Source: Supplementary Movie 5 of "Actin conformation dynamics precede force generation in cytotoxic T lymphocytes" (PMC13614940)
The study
The authors express two fluorescent F-actin probes in primary mouse cytotoxic T lymphocytes (CTLs) and combine them with traction force microscopy, to ask how actin filament conformation relates to the forces these cells exert during migration and killing.

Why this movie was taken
It is one of a set of four (DMSO control and three cytoskeletal inhibitors). Here an OTI mouse CTL is treated with SMIFH2 (20 µM), which inhibits formins, proteins that polymerise linear actin; the drug was added half an hour before imaging and kept in. The cell is on a soft polyacrylamide gel (2.17 kPa) coated with the adhesion molecule ICAM-1. Yellow: eGFP-utrnWT, the wild-type utrophin actin-binding domain. Magenta: mApple-utrnLAM, a mutant of it with altered F-actin binding. Both are made from one plasmid. Cyan: 0.2 µm fluorescent beads embedded in the gel, used to track its deformation. Single panel, spinning-disc confocal maximum intensity projections; printed clock 0 to 100 s, 11 frames, about 10 s apart. Scale bar 5 µm.

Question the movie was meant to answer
With formins inhibited, what are the cell's shape, protrusions and movement like, and how are the two actin probes distributed over time?

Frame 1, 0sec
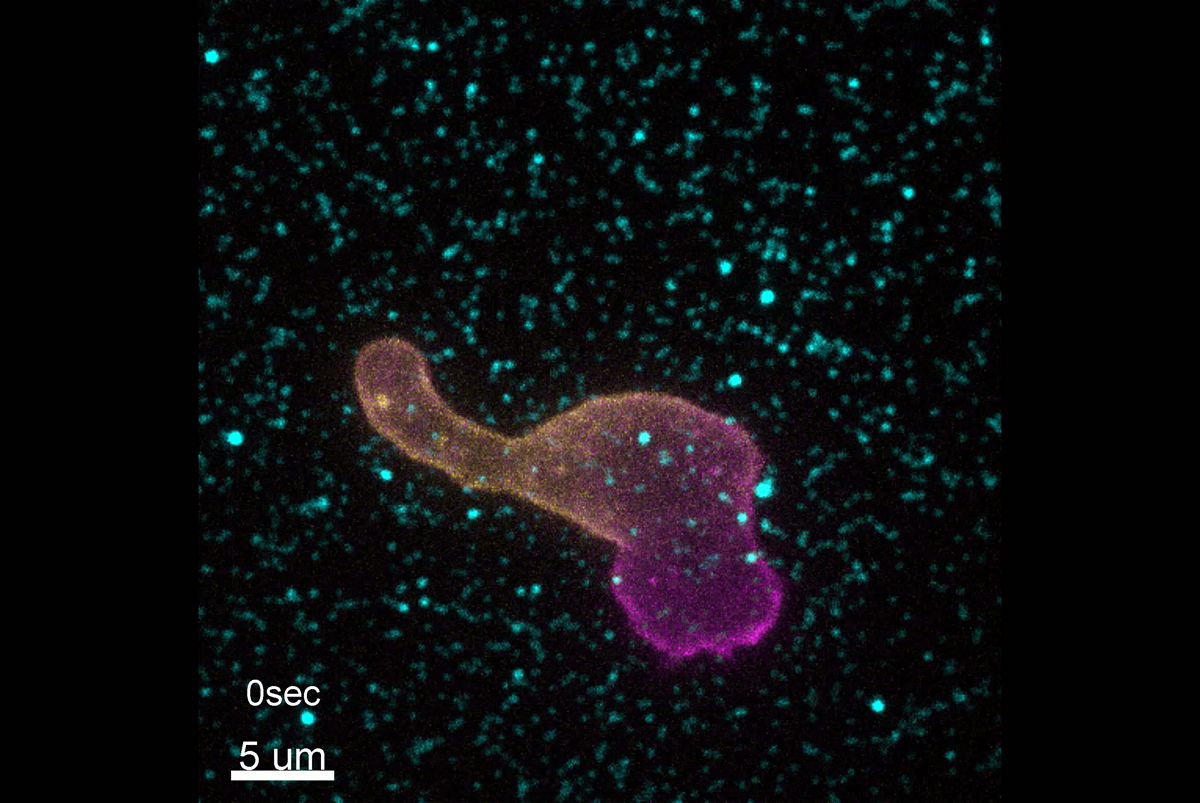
This mouse cytotoxic T lymphocyte crawls on ICAM-1, which its integrin LFA-1 grips. In T cells generally, Arp2/3 builds the branched actin that pushes out the leading edge, formins polymerise linear filaments for the cortex and bundles, and myosin II squeezes the rear and retracts the tail, or uropod. Force passed through LFA-1 deforms the soft gel and shifts its beads. The two utrophin probes bind F-actin differently, so where one outweighs the other may report differences in filament conformation as well as amount. With SMIFH2 on board for half an hour, the experiment asks which of these features survive without formin activity; the drug can also inhibit some myosins, so a rear defect would not implicate formins alone.

The cell is still strongly polarised. It has a broad, slightly ragged lobe joined at a waist to a rounded body, which tapers into a curved tail about 10 µm long. The probes are sorted along this axis: utrnLAM dominates the lobe and is brightest at its rim, while utrnWT is relatively enriched in the rear body and tail, with one bright spot near the tail's end. The lobe is therefore probably the leading edge and the tail an extended uropod, though one frame cannot show movement or traction.

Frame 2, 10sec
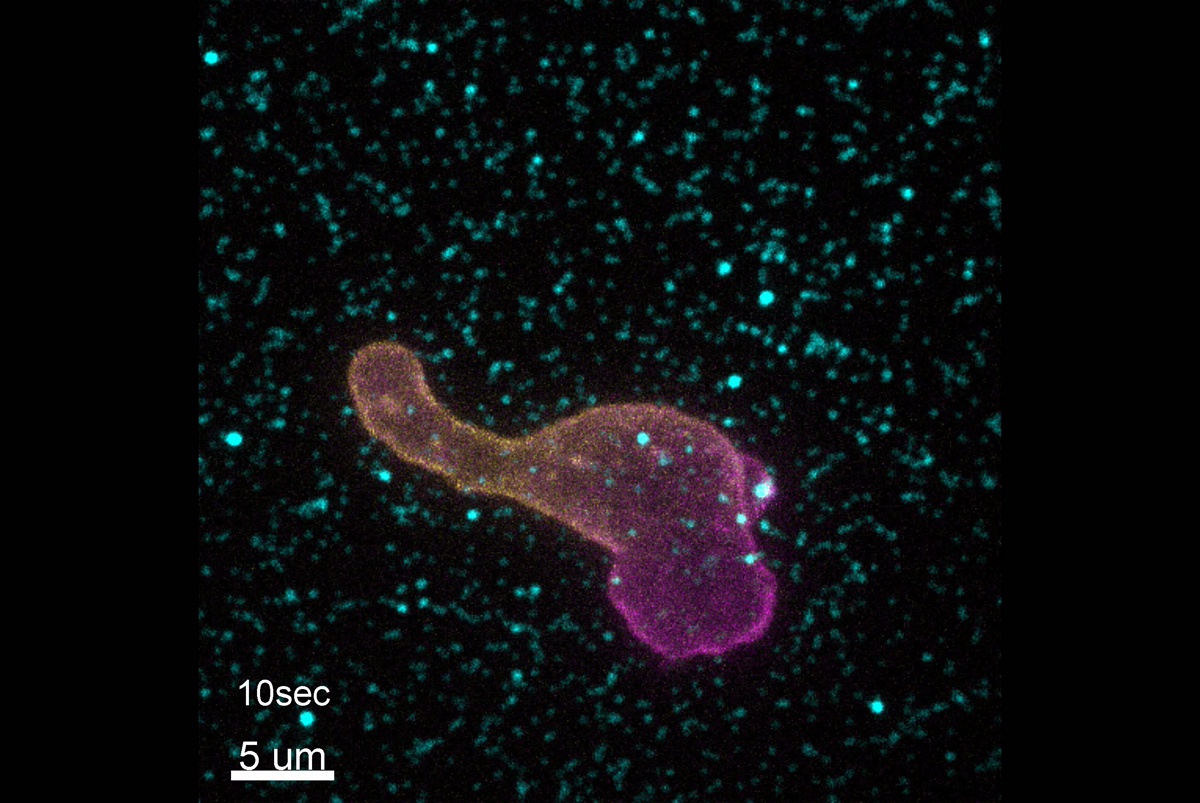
The cell has opened a second protrusion site: within 10 s a small bulge about 1.5 µm deep pushes out from the side of the body, just behind the lobe, so rapid local protrusion survives SMIFH2. utrnLAM dominates it with little utrnWT, as in the lobe, which suggests that this probe bias goes with new protrusions and not only with the main front. The body's old border persists as a line across the bulge's base. That would fit a bleb, where membrane lifts off a remaining cortex, but also a thin Arp2/3-driven sheet sliding out from beneath the body; the projection cannot separate them.

Meanwhile the lobe holds its ground but is already losing its front signature. Its rim smooths, utrnLAM there falls by about a sixth and utrnWT rises by about 40%, so utrnLAM's share of the lobe's displayed signal slips from 0.87 to 0.80 with almost no change in lobe area. The cell-wide probe balance stays constant, so this is local: the lobe's filaments, or what binds them, are changing before any measurable retraction could crowd the cortex. The body's far flank draws in about 0.5 µm, perhaps as contents shift forward, but the utrnWT-enriched tail only bends slightly without shortening. No bead displacement distinct from the whole-field shift is evident by eye.

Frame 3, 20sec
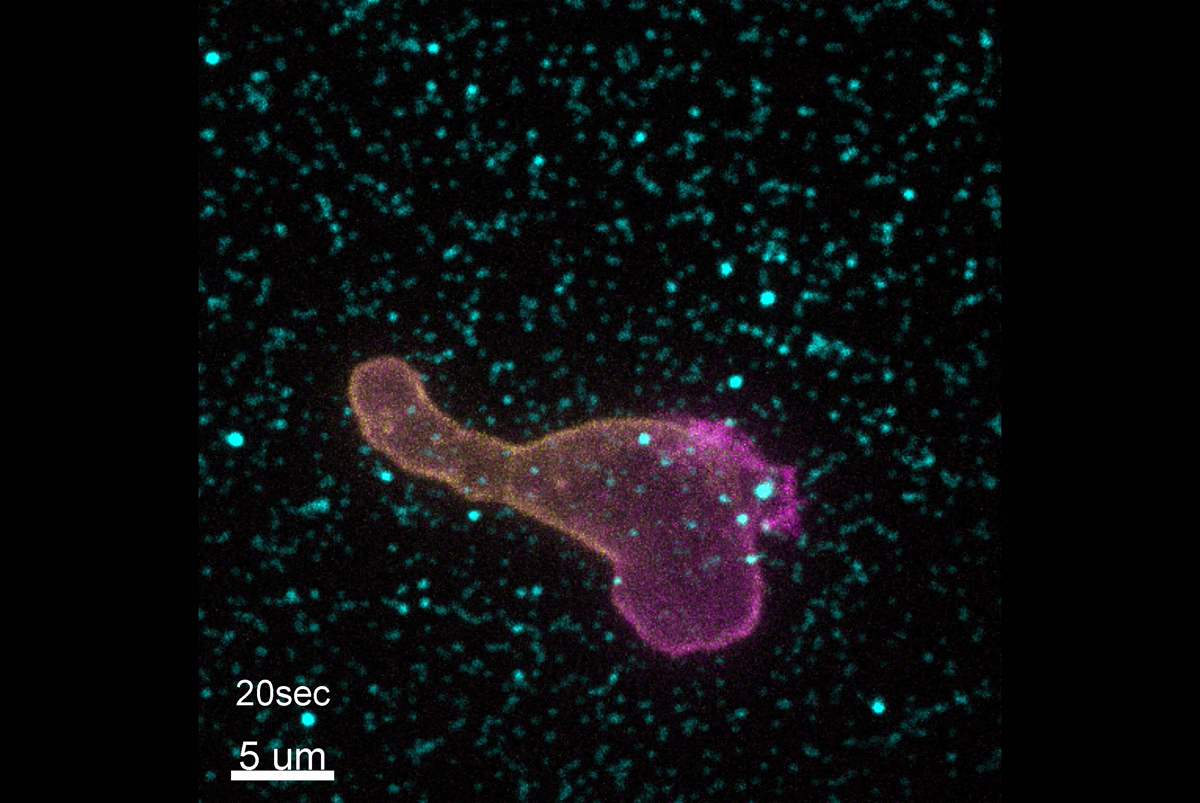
The cell is shifting its protrusive activity from the old lobe to its flank. The small bulge has become a ragged, utrnLAM-rich front that extends about 1 µm further and spreads back along the body's shoulder, so the active margin now spans roughly 7 µm. Its jagged edge and dense probe signal favour Arp2/3-driven ruffling over a simple bleb, although a bleb could have started it and then filled with actin. Either way, vigorous actin-rich protrusion persists in SMIFH2.

The lobe, meanwhile, narrows by nearly 1 µm on the side facing the new front. Its rim becomes smooth and its utrnLAM excess fades towards a more mixed signal, as if it were being demoted from leading edge to ordinary cortex. The two sites probably compete for actin, Arp2/3 or upstream Rac signalling. The tail tip and the body's far flank each draw in about 0.7 µm, so some rear retraction occurs, but the tail stays long and relatively utrnWT-enriched. Beads show no clear local displacement by eye.

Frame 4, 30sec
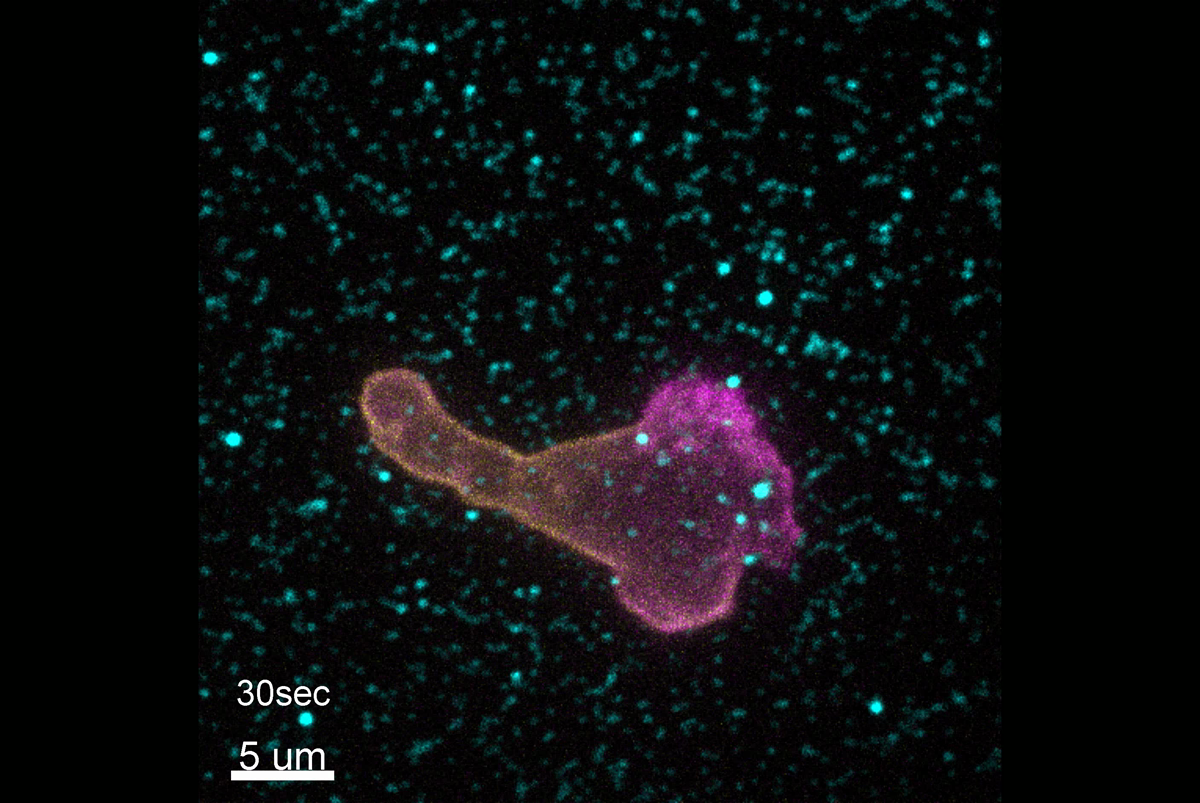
The cell is now turning: the flank protrusion has become its dominant front, while the old lobe retracts. The utrnLAM-rich front pushes about 2.3 µm outward at the body's shoulder and fills in along the side into a continuous, roughly 10 µm margin, although its farthest edge barely advances. This broad sheet with dense signal throughout further favours Arp2/3-driven lamellipodial growth, so fast protrusion does not seem to need full formin activity. The haze around the shoulder suggests that part of it is lifted off the gel as a ruffle.

The lobe pulls in by about 1.2 µm at its end and 1 µm on the side facing the new front. Its rim now carries a more even mix of utrnWT and utrnLAM, so the probe balance follows protrusive state; cortical contraction or loss of protrusive actin could drive this. The tail tip moves forward another 0.8 µm, yet the tail remains long and utrnWT-enriched. Beads near both fronts still follow only the whole-field drift by eye, so any traction here is below what we can see.

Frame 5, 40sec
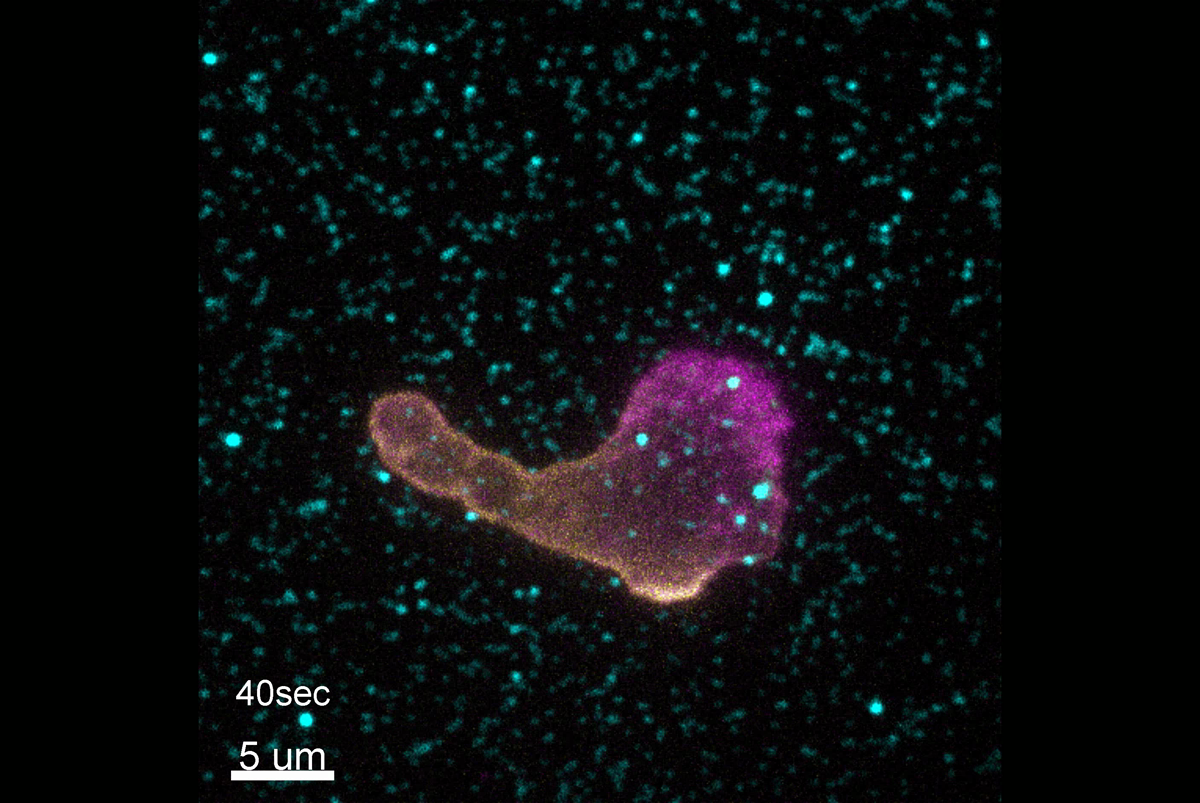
The cell commits to its new direction: the front advances about 1.3 µm at the shoulder, and nearly 2 µm on the side away from the tail, into a broad, rounded dome that is still strongly utrnLAM-dominated, while the old lobe collapses by another 1.5 µm to a low stump. The new front also narrows its focus, since its flank nearest the old lobe draws back by roughly 1 µm and loses much of its utrnLAM.

The stump's rim is now bright because utrnWT there nearly doubles in 10 s, while utrnLAM does not gain at all and falls by about 15%. Shortening could pile up existing cortex and brighten it, but crowding should raise both probes together; one rising as the other falls means that the filaments were remodelled or the probes redistributed between them, perhaps under contraction. This former front has thus acquired a rear-like probe signature. Retraction this quick suggests that useful contractility remains, despite possible myosin inhibition by SMIFH2.

The tail tip shifts about 1 µm towards the body, and the tail's outline becomes slightly wavy near its neck, but its width stays close to 3.5 µm. Beads show no distinct local displacement by eye.

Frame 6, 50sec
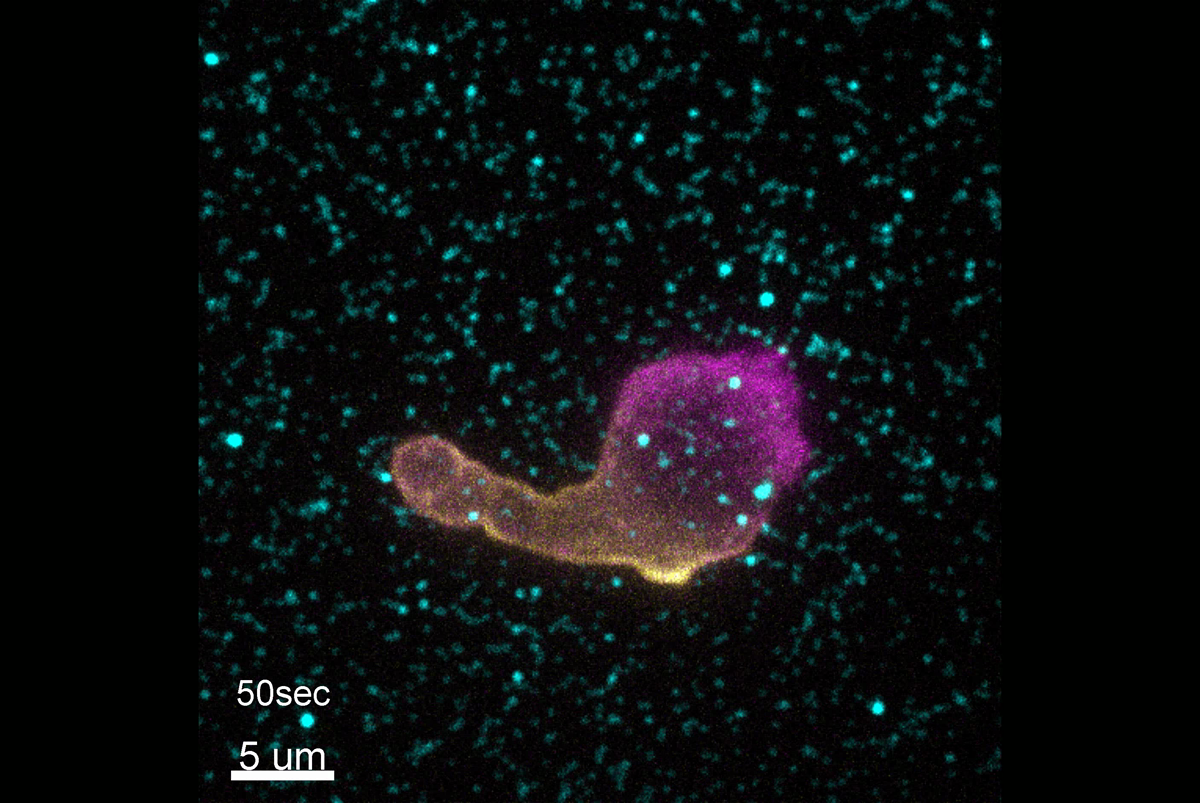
The cell converts its old front into rear-type cortex while the new front pushes on. The stump shrinks by another 0.8 µm to a cap about 2.5 µm wide, and its signal passes from mixed to strongly utrnWT-dominated. utrnWT also strengthens along the adjoining body margin. One patch of cortex has thus gone from utrnLAM-rich to mixed to utrnWT-rich in under a minute, which supports filament remodelling, probably under contraction, over crowding alone.

The utrnLAM-rich front turns ragged again and gains about 1 µm on the side away from the tail, while its top stalls and its flank beside the stump draws in. Actin-driven ruffling therefore persists in SMIFH2.

The tail tip swings about 2.3 µm, sideways and towards the body, its fastest move so far. The tail keeps its width of about 3.5 µm and nearly its full length, so it swings as a whole instead of being squeezed or drawn out. Nearby beads show only the whole-field drift as the tail sweeps past, so it is probably loosely attached and being carried along.

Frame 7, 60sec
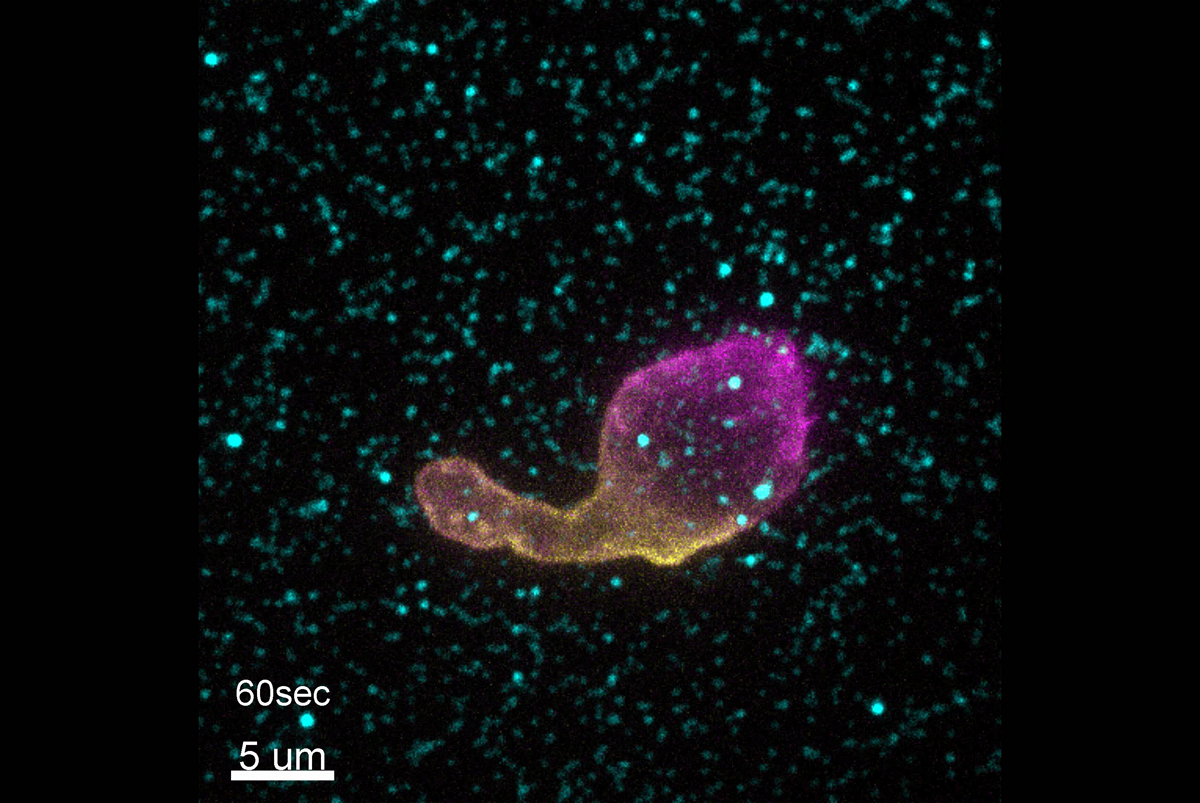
The cell has rebuilt a single front-rear axis, with utrnLAM on the new front and utrnWT across the converted rear. The front's far corner advances about 1 µm and the notch on its flank fills in, while the shoulder nearer the tail stands almost still, so growth in this interval is mainly on the side away from the tail. Its dense utrnLAM rim still suits Arp2/3-driven growth.

The former lobe flattens by another 1 µm and almost merges with the body. Its utrnWT stays as bright as before, while utrnLAM there drops by a further quarter, so this is the most utrnWT-biased cortex so far. The utrnWT-dominated stretch also lengthens along the rear margin, from about 5 to nearly 7 µm, and reaches the tail's neck and the angle where it joins the body. Because the cap has not dimmed as the band grew, simple spreading of crowded cortex does not explain it; local filament remodelling or cortical flow from elsewhere along the margin could.

The tail tip comes in by roughly 1.5 µm and the tail bends more sharply, with a slightly patchy surface suggesting slack or folded cortex. Beads beneath tail and front hold position by eye, so retrieval continues without visible traction.

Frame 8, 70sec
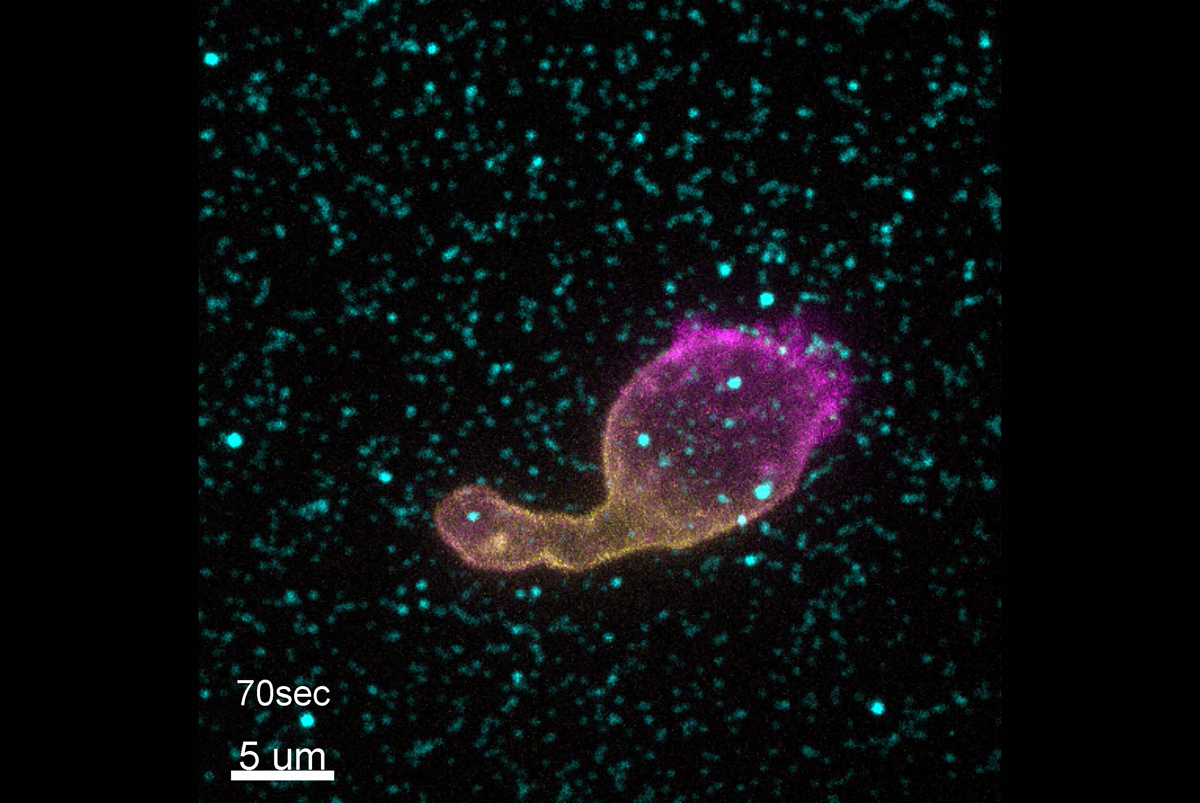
The cell surges forward along its new axis while its rear smooths out. The front's far corner extends about 2 µm, and a second ragged ruffle pushes out about 1.3 µm from the shoulder nearer the tail. Both sites are strongly utrnLAM-dominated, but the margin between them barely moves, so the front is growing at two places at once. The body's rounded border shows through behind the ruffles, as if thin, probably Arp2/3-built sheets extend beyond a thicker cell body.

The last bump of the old lobe is absorbed, drawing in another 0.7 µm. utrnWT there falls by about a third, while utrnLAM hardly changes and is still outweighed. Dispersal of a crowded cortex would dim both probes, so the utrnWT excess itself is fading, as expected if the filament state that favoured it relaxes once retraction finishes.

The tail tip shifts a further 1.5-2 µm, partly sideways, and a spot bright in both probes appears near it, perhaps folded cortex. The tail remains long, so retrieval still lags behind the front. Beads show no distinct displacement by eye, even under the advancing corner.

